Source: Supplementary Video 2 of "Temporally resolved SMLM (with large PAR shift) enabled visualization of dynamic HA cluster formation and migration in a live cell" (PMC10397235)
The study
The authors run single-molecule localization microscopy (SMLM) with a short sCMOS camera exposure and compare it with longer exposures, in NIH3T3 mouse fibroblasts transiently transfected with Dendra2-HA (influenza hemagglutinin fused to a photoactivable protein).

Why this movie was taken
It shows raw camera frames, before localization, from one cell. Five panels, left to right, are labelled 50, 30, 5, 30 and 50 ms: the "reverse" exposure series, recorded one after another with about 1 min gaps, not simultaneously. Greyscale is red fluorescence (peak about 573 nm) from Dendra2-HA activated at 405 nm and excited at 561 nm; bright spots are candidate single-molecule signals. Stated speeds are 15, 25 and 66 frames per second for 50, 30 and 5 ms. Laser powers reportedly differed for 5 ms. Playback timing and scale are not given; fixed or live is not stated for this movie. Some panels are blank in the last frame, perhaps because their recordings ended.

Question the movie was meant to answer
How does the raw fluorescence signal from the same cell compare between camera exposure times?

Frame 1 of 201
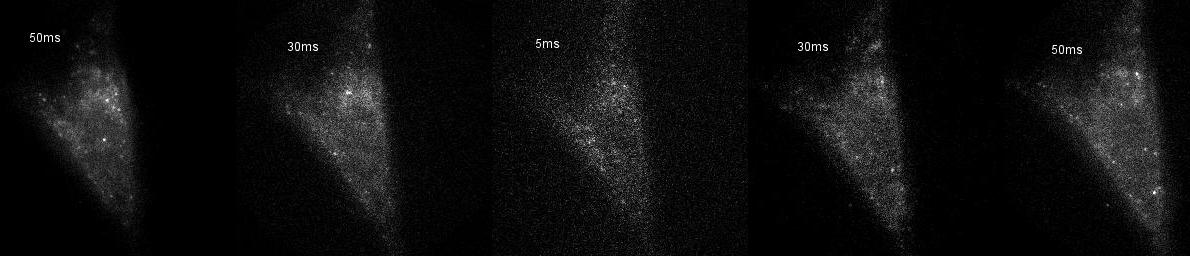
This NIH3T3 fibroblast is making influenza hemagglutinin, a trimeric viral glycoprotein, fused to Dendra2. From other work, HA is folded in the ER, passes through the Golgi and reaches the plasma membrane, where it diffuses and gathers into clusters. Light at 405 nm converts a few Dendra2 molecules at a time to the red form; each then emits under 561 nm, with dark pauses, until it bleaches. The experiment asks how much of that emission, and any movement of HA, one exposure captures.

At the start of each recording, a sparse subset of Dendra2-HA is already emitting: discrete spots are scattered over the cell body and along its tapering edges, above a diffuse glow that fills the cell outline. The glow probably combines out-of-focus, moving or unresolved Dendra2-HA with autofluorescence. A brighter patch in the broad part of the cell could be Golgi-associated HA or simply thicker cytoplasm. The fibroblast keeps nearly the same triangular outline in all five recordings, so it changed little in shape between them, though that does not show whether it is fixed or alive. At 5 ms the spots barely rise above the grain, as expected when each molecule delivers fewer photons per frame, although laser power and display scaling may also differ.

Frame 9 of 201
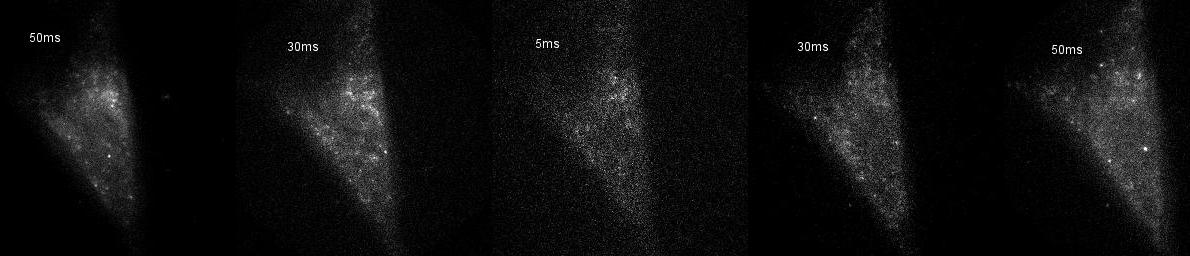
Dendra2-HA molecules are turning over between dark and emitting states: most spots from the first frame are gone and others have lit elsewhere, while the cell outline stays put. Bleaching, dark-state entry or movement could each end a spot, and 405 nm activation or recovery from a dark state would supply new ones.

The clearest gain is in the first 30 ms recording, where emitters multiply in the broad part of the cell and along its slanting margin. A few sites there, notably one near the straight edge, stay bright or relight across several frames. That could be one long-lived emitter or several neighbours in an HA cluster, and it suggests little displacement at those sites. The glow skirts a dimmer central area, possibly the nucleus, as expected for a membrane glycoprotein. Sharp emitters do light over that area in the first 50 ms recording, probably HA in membrane above or below the nucleus.

At 5 ms, a few spots surface briefly in the same broad region. Equal frame counts probably span less real time there, so turnover rates cannot be compared directly between panels.

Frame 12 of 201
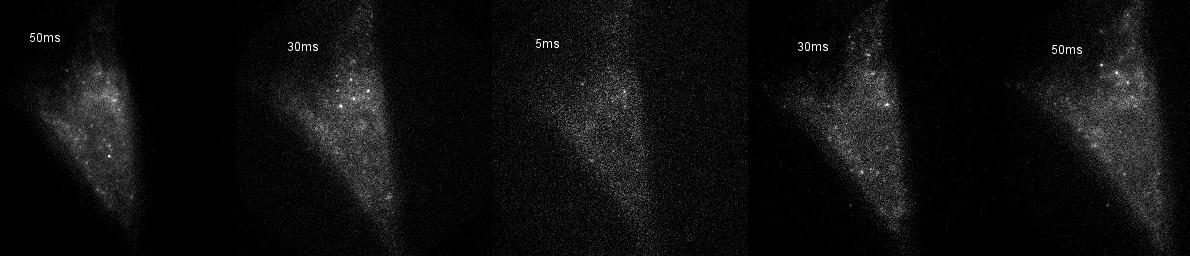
Dendra2-HA emission in the first 30 ms recording thins from a crowd to a few well-separated emitters. The dense group near the straight edge and the patches along the slanting margin fade mostly within one frame, so the earlier gain was a brief fluctuation rather than a rising trend. Many molecules probably bleached or went dark at about the same time by chance, though a change in activation or moving unresolved molecules could contribute.

The isolated emitters have very different lifetimes. One in the broad part of the cell holds its position for three frames, while a bright one near the straight edge lasts a single frame. In the first 50 ms recording, several sites stay lit throughout, the brightest of them over the dim area. Such fixed positions suit anchored, clustered or chemically fixed HA, but if these are consecutive camera frames, slowly diffusing HA might shift too little to see.

At 5 ms, one faint spot recurs at the same place in two frames, which makes camera noise less likely.

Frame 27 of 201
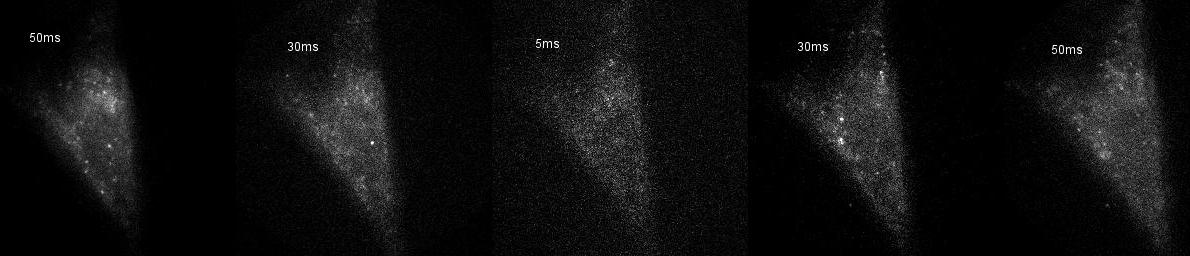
Dendra2-HA keeps switching on and off in short, local bursts, with no clear overall rise or loss of emitters. In the second 30 ms recording, two bright sites appear near the slanting margin at the end. One is compact, like a single emitter, and lights only in the latest frame. The other is irregular and was already lit one frame earlier, so it probably holds several unresolved neighbours, as an HA cluster could, although one molecule moving during the exposure would also smear its spot.

Near the straight edge, a site that lit three frames earlier has stayed on at almost the same place and now has an extension beside it. That fits a second emitter turning on next to a slowly moving or fixed one, but chance overlap cannot be excluded.

At 5 ms, a few emitters near the slanting margin, then near the straight edge, briefly stand clear of the grain. The short exposure can therefore catch bright molecules, while dimmer ones probably stay hidden. The steady outline and glow suggest the cell itself changed little.

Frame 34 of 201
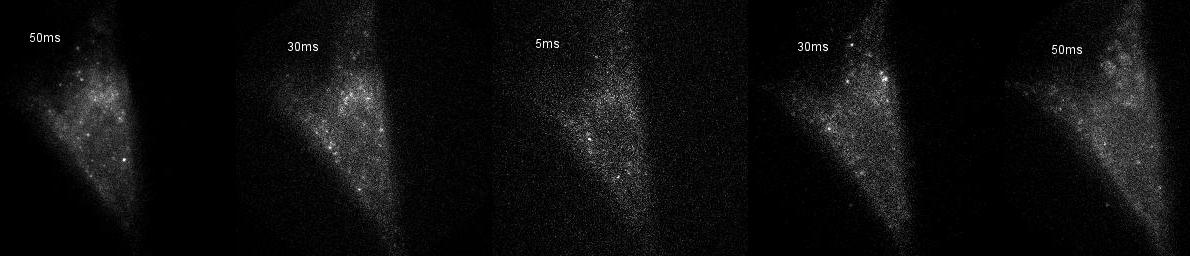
Individual Dendra2-HA sites now show both steady emission and blinking. In the second 30 ms recording, the compact emitter near the slanting margin goes dark for one frame, then relights at the same place. A reversible dark state of one molecule would do this, as would a close neighbour switching on. The irregular site dims over two frames, consistent with several emitters stopping at different times. Another emitter beside that margin later holds its position for four frames, while most others in a brief burst around it last only one.

The site near the straight edge remains active throughout, and a distinct second peak beside it becomes the brighter of the pair. This strengthens the earlier reading of neighbouring emitters, probably in an HA-rich patch, though it does not establish a cluster.

At 5 ms, a bright pair near the slanting margin emerges in the latest frame. Short exposure therefore still catches the brightest bursts; the cell outline is unchanged.

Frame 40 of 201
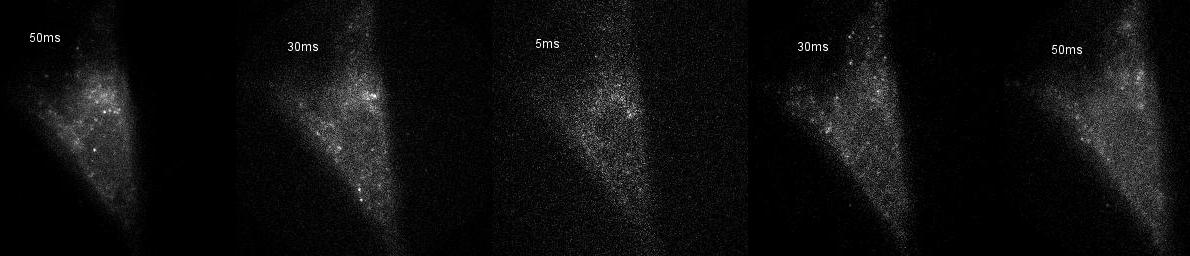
Dendra2-HA emission keeps recurring at fixed sites. In the first 30 ms recording, an emitter low on the slanting margin shines for three frames, weakens, goes dark, then relights at the same place. A neighbouring site comes on as the first weakens. On its own that handover could look like one molecule hopping, but both are bright together at the end, so at least two emitters are present. Reversible blinking or activation of close neighbours would explain the relighting; neither site shows clear displacement.

Near the straight edge of that recording, an irregular patch brightens, subsides for two frames and flares again, as an HA-rich region with several unresolved emitters would. Much of the signal still borders the dim, probably nuclear area.

At 5 ms, the bright pair dims after one frame, though one member stays faintly lit at the same place for several more; a compact group now emerges near the straight edge. In the second 30 ms recording, the previously bright pair has faded, probably through bleaching or dark states. The cell outline is unchanged.

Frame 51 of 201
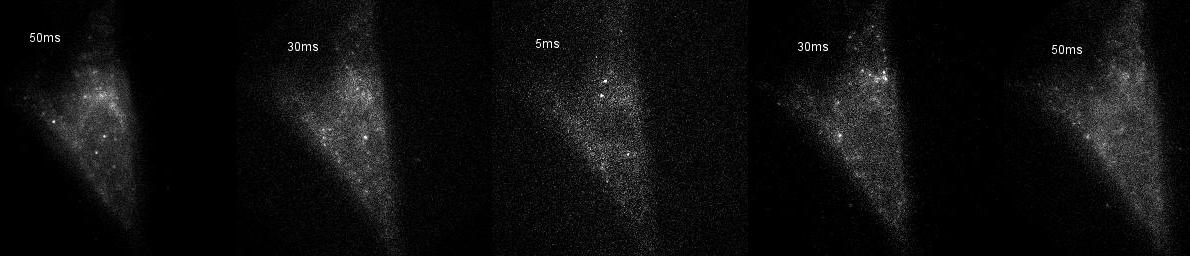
Dendra2-HA emission moves between regions while single sites stay fixed. In the first 30 ms recording, a burst along the slanting margin brings several neighbouring sites on and is gone almost at once. A bright emitter then lights over the dim central area, goes dark for one frame and relights at the same place, staying on to the end of the interval. A reversible dark state of one molecule explains this most simply. If that area is the nucleus, HA in the plasma membrane above or below it could put emitters there, as it could for those in the first 50 ms recording. In that recording, glow now arcs around the dim area, which fits perinuclear membrane such as the ER and supports the nuclear reading.

In the second 30 ms recording, one site by the slanting margin stays lit as a compact group flares near the straight edge, so slow and fast turnover coexist. The second 50 ms recording has a brief burst, then mostly glow.

At 5 ms, an emitter in the broad part persists and a second joins it, both sharply clear of the grain. Photon yield per burst probably decides which molecules this exposure detects.

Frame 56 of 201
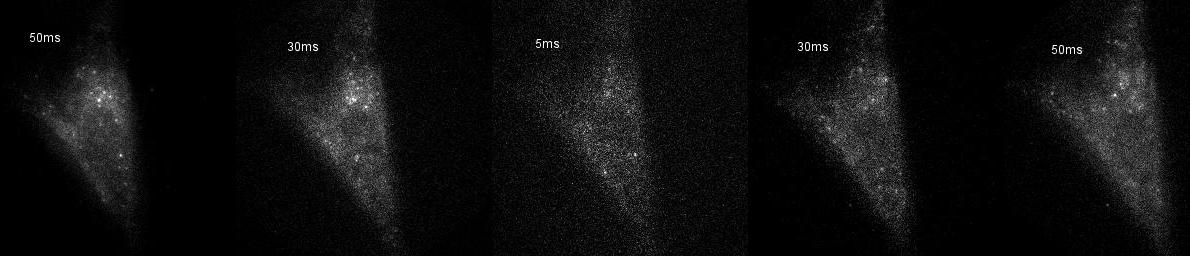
The densest Dendra2-HA emission now comes from a cap beside the dim, probably nuclear area, in the broad part of the cell. In the first 30 ms recording, the cap gathers a few emitters, brightens into a band and stays active while individual spots within it change. The cap is also richly spotted in the first 50 ms recording. Repeated activity there in separate recordings supports a lasting HA-rich region, perhaps Golgi or perinuclear ER, better than a chance burst, although a thicker cell or more folded surface membrane could do the same.

Elsewhere, emitters are short-lived. The one over the dim area weakens and goes dark, a pair by the slanting margin flares briefly, and one at the straight edge holds its position for three frames. In the second 30 ms recording, the slanting-margin site stays put for four more frames, then disappears, probably by bleaching or a dark state.

At 5 ms, the bright pair goes dark one member at a time, a frame apart, as independently blinking or bleaching molecules would.

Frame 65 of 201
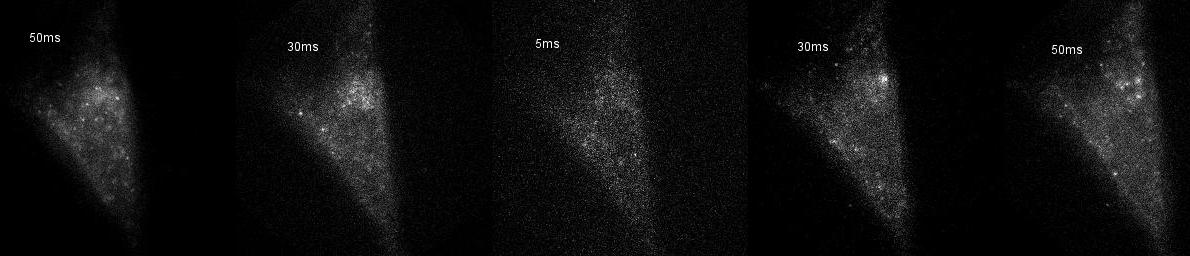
Dendra2-HA molecules close together on the slanting margin now switch on and off independently. In the first 30 ms recording, one emitter lights there and holds its position for five frames. A second comes on just beside it, both shine together for two frames, then the first goes dark while the second persists. Their overlap rules out a single hopping molecule as the whole explanation. Both are dark by the end, when two other sites farther along the margin have lit.

The perinuclear cap loses its bright band at once, but one site at its edge later stays lit for three frames, and the cap ends crowded with dimmer emitters. This renewed activity supports a lasting HA-rich region, without identifying the compartment.

In the second 30 ms recording, a site near the straight edge remains active and becomes very bright, probably because unresolved neighbours emit together. At 5 ms, only brief, faint spots emerge. The cell outline is unchanged.

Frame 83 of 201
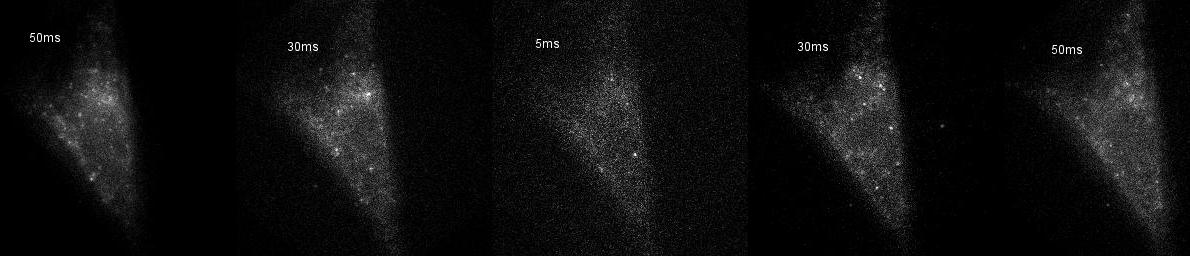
Dendra2-HA sites that go quiet are being reused, so much of this turnover is probably reversible blinking or fresh activation of close neighbours, not only bleaching. In the second 30 ms recording, the very bright site near the straight edge goes dark, flares again at the same place and fades as activity shifts to a pair just beside it. An emitter across the broad part lights, drops out, then returns in place, brighter. This favours a lasting HA-rich patch, with no clear displacement.

The perinuclear cap in the first 30 ms recording also flares repeatedly along its border with the dim area, again suggesting concentrated HA. In the second 50 ms recording, the bright group near the straight edge dwindles stepwise, but a few sharp emitters are back there by the end.

At 5 ms, one site near the straight edge recurs in place and is now clearest, so it is unlikely to be noise. Spots also light off the cell in the second 30 ms recording, one brief, one faint and recurring, and one bright at the end. These could be shed or coverslip-bound material, so not every spot need be cellular HA.

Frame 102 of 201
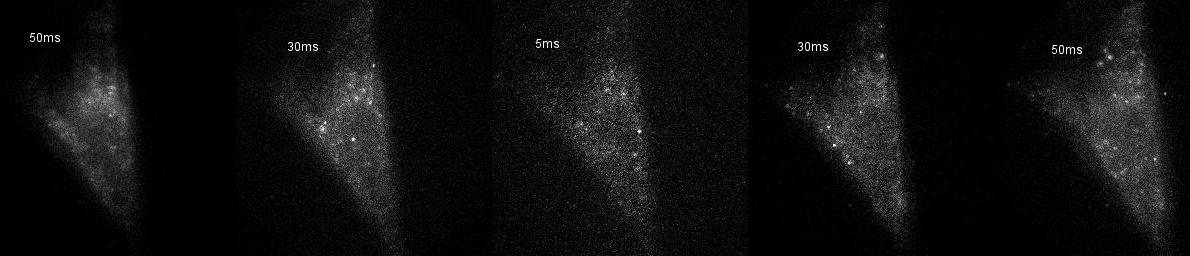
Dendra2-HA emission in the second 30 ms recording shifts from the straight edge to the slanting margin. The bright pair near the straight edge is lost early. A diffuse patch then rises beside the slanting margin for about six frames and gives way to several compact emitters. The patch could be unresolved, moving or slightly out-of-focus HA; nothing shows that it condensed into the spots.

One margin site is lit at the same place in every one of the last ten frames, with no measurable displacement, and ends among the brightest. A molecule diffusing freely in the membrane would probably have wandered in that time, so this favours anchored, clustered or fixed HA. Just beside it, the emission peak shifts back and forth and looks elongated, so neighbours probably take turns, though local movement is possible.

The brightest off-cell spot stays lit for many frames, dims, drops out, returns and then disappears, as a blinking and finally bleached fluorophore would. In the first 50 ms recording, the perinuclear cap returns mostly to glow, whereas at 5 ms a bright emitter appears at the straight edge with fainter ones in the cap. The cell outline is unchanged.

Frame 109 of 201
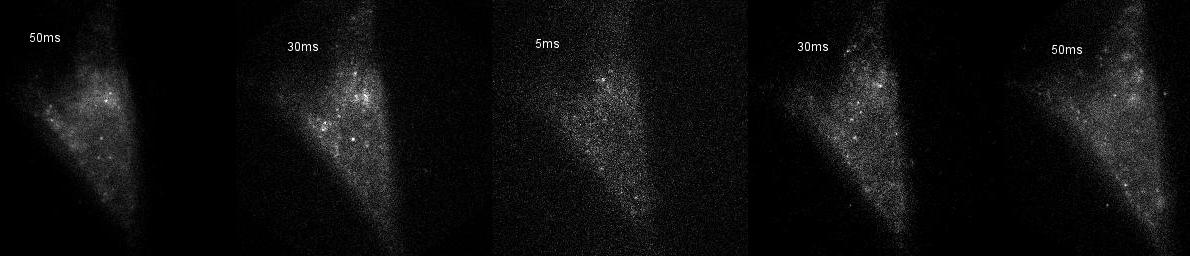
In the second 50 ms recording, Dendra2-HA emission loses its sharp spots and settles into two hazy patches beside the straight edge. The upper patch brightens midway, then weakens. The lower keeps its place while its fine structure changes, as a dense HA region with unresolved emitters would, although out-of-focus or moving HA could look similar. Near the slanting margin, one compact emitter stays at the same place through most of the interval and then vanishes, probably by bleaching or a dark state, while a brighter neighbour lasts one frame. Above the broad part, one member of the earlier bright pair disappears and relights in place. A spot outside the straight edge persists, probably as coverslip-bound or shed material.

In the first 30 ms recording, an emitter over the dim area drops out for one frame, then relights in place and stays on, as one blinking molecule would. The perinuclear cap flares again at the end. The first 50 ms recording has thinned: only about half as many emitters stand out per frame as at its start, probably because bleaching has outpaced activation. In the second 30 ms recording, most bright margin sites go dark within a frame or two. At 5 ms, the straight-edge emitter is also lost, and a small group in the cap is clearest at the end.

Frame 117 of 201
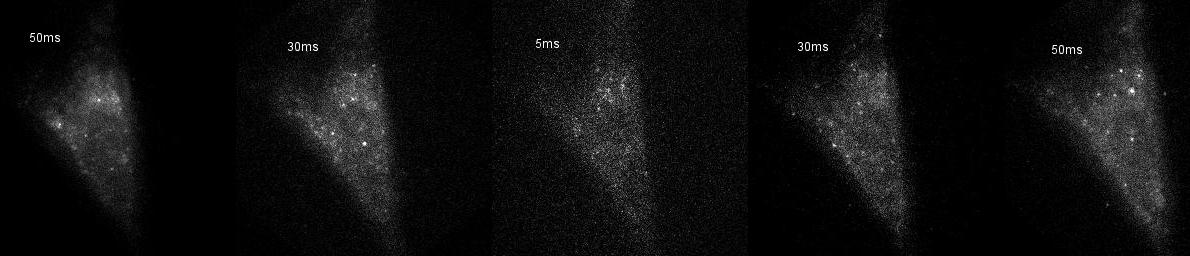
Dendra2-HA shows contrasting lifetimes at fixed sites in the first 30 ms recording. The emitter over the dim area goes dark, while another lower in the cell lights and holds its position for five frames before vanishing. One slanting-margin site lasts longer still, and its neighbours light after it is lost. Such stability fits anchored, clustered or fixed HA, with the end of each run probably due to bleaching or a dark state. Elsewhere over the dim area, a faint emitter stays put for several frames; the signal then steps slightly aside in a single frame, becomes about twice as bright and stays put again. A close neighbour switching on as the first goes dark explains this better than diffusion, though one hop is not excluded.

The perinuclear cap loses its bright band at once, and emission moves to a small group on its inner border, keeping this region active.

In the second 50 ms recording, compact emitters rise above the haze in the broad part, so the earlier loss of sharp spots was temporary. At 5 ms, the cap group fades and several emitters return there, supporting an HA-rich region. The cell outline is unchanged.

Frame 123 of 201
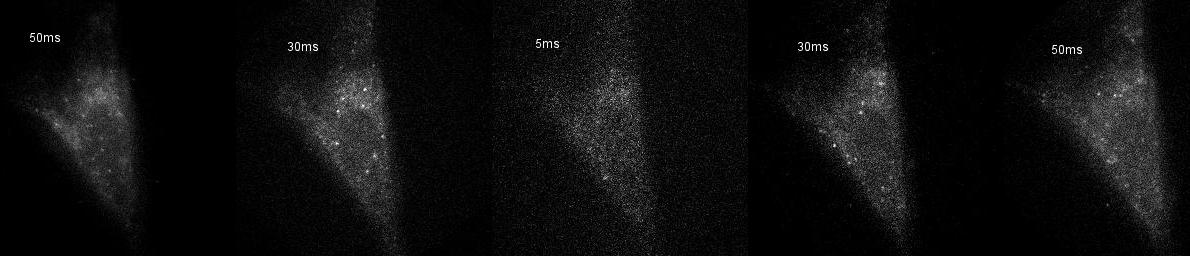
Dendra2-HA keeps the perinuclear cap active by blinking at fixed sites as well as by lighting new ones. In the first 30 ms recording, one cap site emits for four frames, disappears for one, then relights in place. That fits one molecule leaving a reversible dark state, or activation of a close neighbour. Another cap emitter stays put for four frames and then goes dark. Two more light on the cap's inner border, giving a cluster of sharp spots by the end.

Over the dim area, the emitter that had settled dims and goes dark. A bright spot later appears nearby for one frame, followed by a weaker one slightly farther along. These could be separate molecules or one moving, and this sequence cannot decide.

In the second 50 ms recording, the bright group in the broad part fades to weaker spots. At 5 ms, the cap group brightens briefly, then sinks into the grain, leaving a lone spot near the slanting margin. The cell outline is unchanged.

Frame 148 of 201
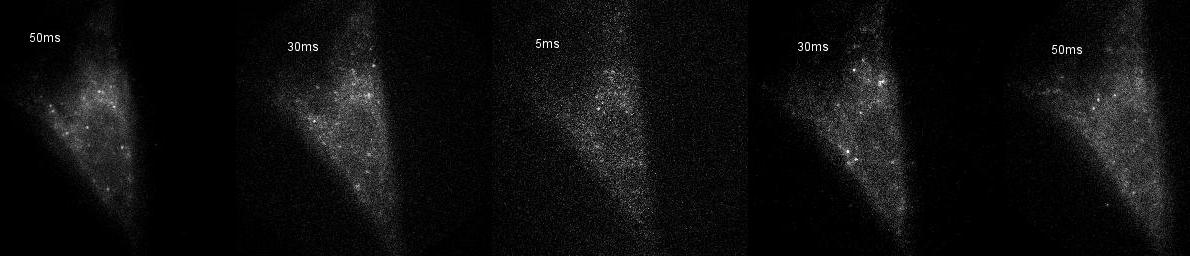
Dendra2-HA keeps relighting at the same few sites, with no net rise or fall. In the second 30 ms recording, the patch near the straight edge is lit at every moment sampled, but its membership changes: a single peak gains neighbours, gives way to two flanking spots, then becomes a bright compact group again. One fluorophore would not do this, so the patch probably holds several HA molecules emitting in turn, which strengthens the HA-rich reading.

Beside the dim area, another site blinks repeatedly and ends lit, all without clear displacement. Reversible dark-state recovery or activation of a co-localized neighbour would explain that. A slanting-margin emitter shines for seven frames, goes dark for two, then relights more weakly before it is lost, while others light farther along.

In the first 30 ms recording, the perinuclear cap flares into a band and then subsides; in the first 50 ms recording, sharp emitters return to the cap and margin. At 5 ms, the cap repeatedly yields a few clear spots, again marking where emission is densest.

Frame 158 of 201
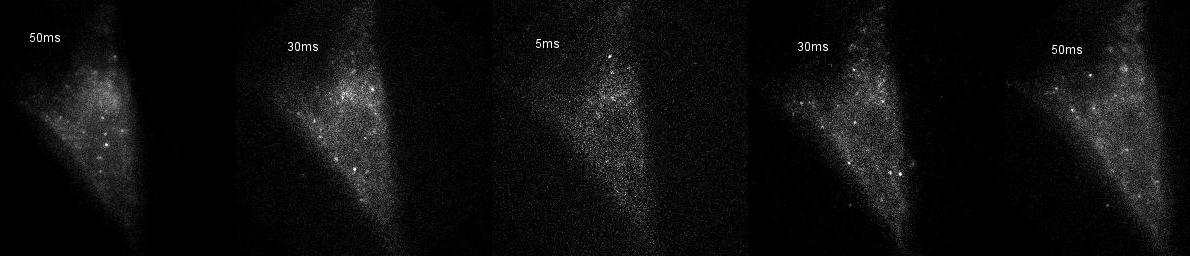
Dendra2-HA blinks in place at two sites on the slanting margin of the first 30 ms recording. The lower site is lit in every frame but sinks to about half brightness in one of them, then returns in full with no measurable displacement. A molecule spending part of that exposure dark would do this, as would a neighbour taking over. The upper site dims and recovers too, beside a neighbour that stays on only briefly. This supports anchored, clustered or fixed HA there.

The perinuclear cap works differently: single emitters light at changing positions before a compact group appears, as in a dense HA region.

In the second 30 ms recording, the straight-edge patch fades, flares again and subsides, and a bright pair lights lower on that edge. In the first 50 ms recording, the perinuclear arc softens and several emitters light over the dim area, again consistent with HA membrane above or below the nucleus. At 5 ms, an early cap burst fades and one clear emitter ends above it. The cell outline is unchanged.

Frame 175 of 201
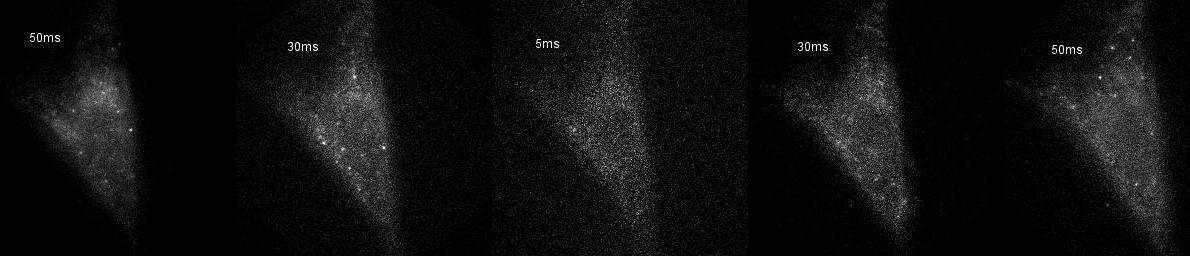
Dendra2-HA emission in the first 30 ms recording shifts from the perinuclear cap to the slanting margin. The cap still flares late, then falls to haze within a few frames as a row of compact emitters lights along the margin. Independent activation and loss at the two sites explains this better than HA transport, because no spots travel between them.

Lifetimes remain mixed. The lower margin site that had recovered in place stays lit and gains a close neighbour; both go dark together, and one of them relights one frame later. Above the cap, another site lights early and stays on for the rest of the interval, about 16 frames, with a brief companion beside it. This suggests anchored, clustered or fixed HA.

In the second 30 ms recording, the bright pair low on the straight edge is lost early, and one of its sites later relights. Beside it, two fixed sites take turns: one lights, the second replaces it for six bright frames, then the first returns. Two blinking neighbours explain this better than a molecule hopping out and back. The second 50 ms recording thins to a few persistent emitters, then regains others in its upper part. At 5 ms, two very bright bursts, by the slanting margin and then near the straight edge, last only a frame or two each. The cell outline is unchanged.

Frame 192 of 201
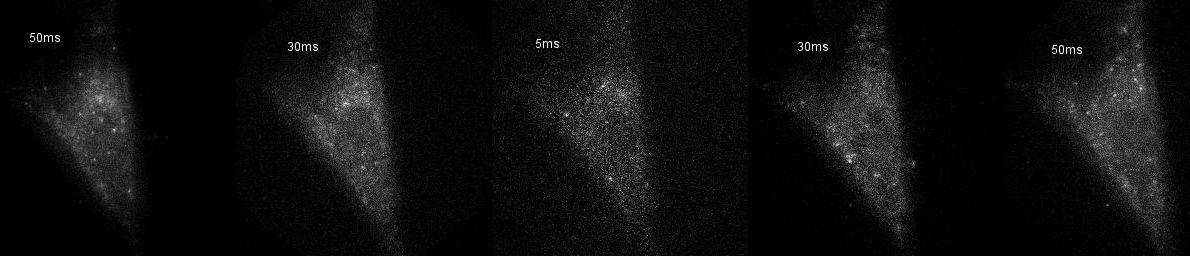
Dendra2-HA along the slanting margin of the second 30 ms recording lights in repeated bursts within one short stretch. A few emitters appear there and fade within several frames; after a hazier spell, three brighter sites light. One dims and brightens again without clear displacement. Just below it, the brightest point shifts slightly between samples and ends as a compact, irregular group. Several neighbouring molecules emitting in turn explain this better than one fluorophore and suggest an HA-rich patch, although local movement could contribute. A faint spot just outside the straight edge also returns in place, as blinking coverslip-bound or shed material would.

In the first 30 ms recording, the margin row does not vanish at once. Two close emitters low on it hold their positions for about ten and nine frames, overlapping for several, before both are lost, and a third site farther up stays lit for most of the interval. The perinuclear cap then stands out as an arc around the dim area, without spots travelling between them. At 5 ms, the cap yields a brief pair, fades, then brightens again as two emitters stand out toward the slanting margin. The cell outline is unchanged.

